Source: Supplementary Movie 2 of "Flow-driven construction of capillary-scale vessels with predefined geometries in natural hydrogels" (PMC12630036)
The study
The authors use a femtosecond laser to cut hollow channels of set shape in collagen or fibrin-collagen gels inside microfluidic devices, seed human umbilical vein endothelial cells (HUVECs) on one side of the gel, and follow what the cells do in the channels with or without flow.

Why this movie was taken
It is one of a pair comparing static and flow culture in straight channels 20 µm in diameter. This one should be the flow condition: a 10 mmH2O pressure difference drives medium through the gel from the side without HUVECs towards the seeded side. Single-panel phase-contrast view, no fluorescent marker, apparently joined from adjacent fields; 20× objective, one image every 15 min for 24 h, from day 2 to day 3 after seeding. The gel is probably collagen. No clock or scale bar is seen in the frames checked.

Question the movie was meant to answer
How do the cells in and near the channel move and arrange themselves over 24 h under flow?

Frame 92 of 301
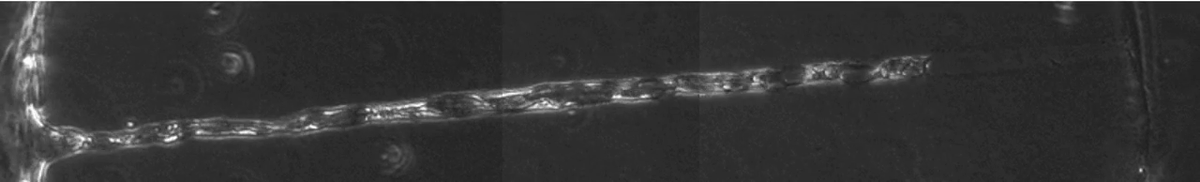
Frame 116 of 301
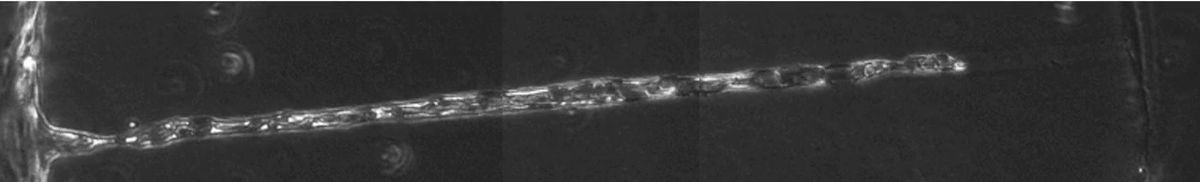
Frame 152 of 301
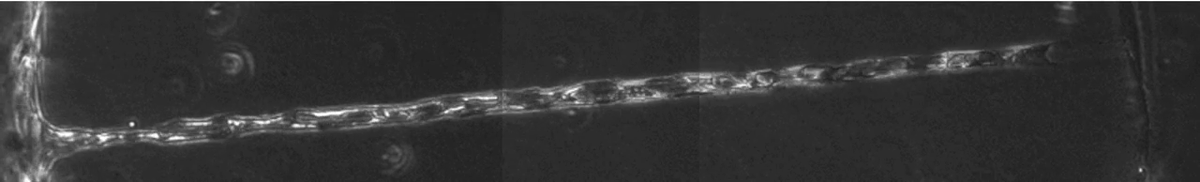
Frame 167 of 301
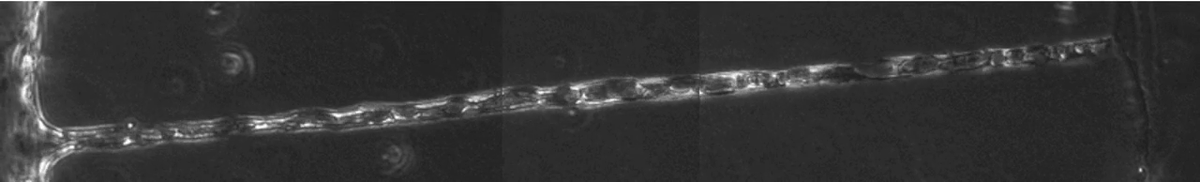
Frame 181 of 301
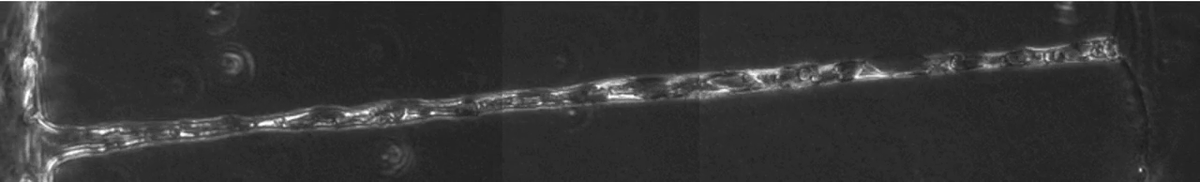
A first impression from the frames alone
Repeated, roughly regular break-and-rejoin cycles at the front of the file. Clear gaps or very thin links behind the front group are seen near frames 74, 131, 188, 239 and 277, with apparent rejoining near frames 92-106, 147-155, 212 and 261-266. At one image per 15 min (about three frames each), gaps recur about every 3-5 h. The piece that pulls away is short, probably one to a few cells. One-off junction failure would not give such even spacing. A guess is a load-and-release cycle: contact is made, tension builds because front cells move faster, then the link fails. It could equally be a chance series of five events involving different cells, and thin processes may persist in some gaps.

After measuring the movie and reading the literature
Front cells repeatedly part, then followers close up
In one channel under flow, the front few cells of an advancing file of blood-vessel lining cells were separated from the rest by a visibly empty gap four times in 24 hours, and three of the four gaps closed again, although the paper describes this file as advancing without disrupted contacts.

What could not be tested comes first: no membrane or junction label, no second flow channel, and supplement files mmc2-5, mmc7 and mmc8 unopened when calls ran out. What follows is one recording.

Under flow running against their advance, HUVECs creep along a 20 um channel. The paper says this file lengthened without disruption of cell-cell adhesion. At its front, the movie does not look like that.

After removing repeated frames (96 unique images over 24 h; the file loops at f289) I straightened the tube and measured texture. Empty channel reads 1.9 and cell-filled tube about 27. Behind the front cells the reading fell to near the empty level in four episodes: 6.25-7.25 h, 10.75-11 h, 18.25-21.25 h (with a thin contact at 20.75 h) and from 22.75 h. Gaps reached about 26-30 um. Three of four closed; the fourth is the front cell leaving the channel, still open at the end. The rear stayed filled.

The rhythm fails. The reader's f188 is a thin link that later opens into the f239 gap. Three objective intervals of about 4.5, 7.5 and 4.5 h fit chance (7%); the reader's frames look more even because they were selected.

The load-and-release idea is partly supported. Displacement is faster towards the front. In one of four episodes a teardrop-shaped follower on a straight thread rounds and the thread vanishes. Against it, the front edge of that gap also slipped back, the third gap opened 4-5 h after the front reached the exit, and its front cell touched and withdrew. Round cells beside two of four gaps leave division open. Phase contrast can miss flat cells, so lost contact is inferred, as is tension.

The one independent movie, static, also shows a front gap bridged before lasting fragmentation. Rejoining is therefore not shown to be special to flow.

Fig. 5B at 6 h shows the pinched thread; its other panels miss the closed gaps. Fig. 6 has high tip vimentin under flow, but also PECAM-1 between tip cells, which counts against general junction loss. The nearest opened paper treats cancer-strand rupture in microchannels and leaves out reattachment. What remains new is small: three of four front gaps closing in one endothelial channel, and a caution about "without disruptions". Labelled membranes and VE-cadherin in several flow channels would decide it.

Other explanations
(a) Optical gap: flat cells or thin processes persist, so contact is never lost in at least some episodes (about 35%; overlaps the others). For: dark threads and faint lines cross parts of gaps 1 and 3. Against: K falls to the empty-channel range in gaps 1, 2 and 3; that bounds texture, not membrane.
(b) Mitotic or transient rounding of the rear cell opens the gap (about 15% as main cause). For: a round bright cell borders 2 of 4 gaps (f77, f242). Against: gap 1 widens before full rounding; gap 3 was open for over an hour before f242; none at gap 2. Division was neither shown nor excluded.
(c) Contact inhibition (about 10%). For: 1 touch and withdrawal, f248-254. Against: the front stays closed by texture for hours between gaps 1 and 2 and between 2 and 3.
(d) Regular load-and-release oscillator, the reader's guess (about 5%). For: selected frames look even. Against: objective intervals 4.5/7.5/4.5 h, mixed opening modes, 1 of 4 recoil-like.
(e) Chance series of unrelated failures in different cells (cannot be told from the best account with 4 events). Against: by eye the same one or two interfaces recur.
(f) File, drift or stitch artefact (<2%): drift is small and gaps travel with the cells, while tile seams are fixed.

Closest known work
Nearest opened: PMC12410839 (rupture and reattachment passages): cancer strands in microchannels rupture, mostly single cells, explained by high-motility leaders. Same: front dissociation in a channel. Differs: cancer cells; "reattachment following dissociation is not considered". Left as new: closure of 3 of 4 front gaps, in one endothelial channel.
PMC12630036 (source, opened): same recording; reports static fragmentation and denies disruption under flow.
PMC4776176 (opened): endothelial leaders joined to followers by discontinuous junctions on 2D patterns; no break and rejoin in the passages read.
PMC9068620 (opened): only mural-cell detachment found; not a match.
Abstract openings only: PMC6594931 (U-turns and overtaking in endothelial sprouts), PMC13117676 (single-cell trains), PMC10695941 (contact inhibition in one dimension).
The search was seven short queries; an endothelial precedent could have been missed.

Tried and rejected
Five evenly spaced breaks: rejected (one is a thin link that later opens, one is an exit). The first tip finder took fixed channel-end texture for the tip; replaced (then 22). K<7 counts pale cell bodies as gaps, giving extra runs along the file and between the two front cells; stricter cut-offs were used, and the result depends on this: at K<3.3 gap 2 is 2 images and gap 3 loses f230 and f257. Static thresholding picked up debris and empty space near the tip; its numbers were dropped and the panels read by eye. Division as a cause: left open. A last literature-related call and mmc8 were refused because the 40-call limit was reached.

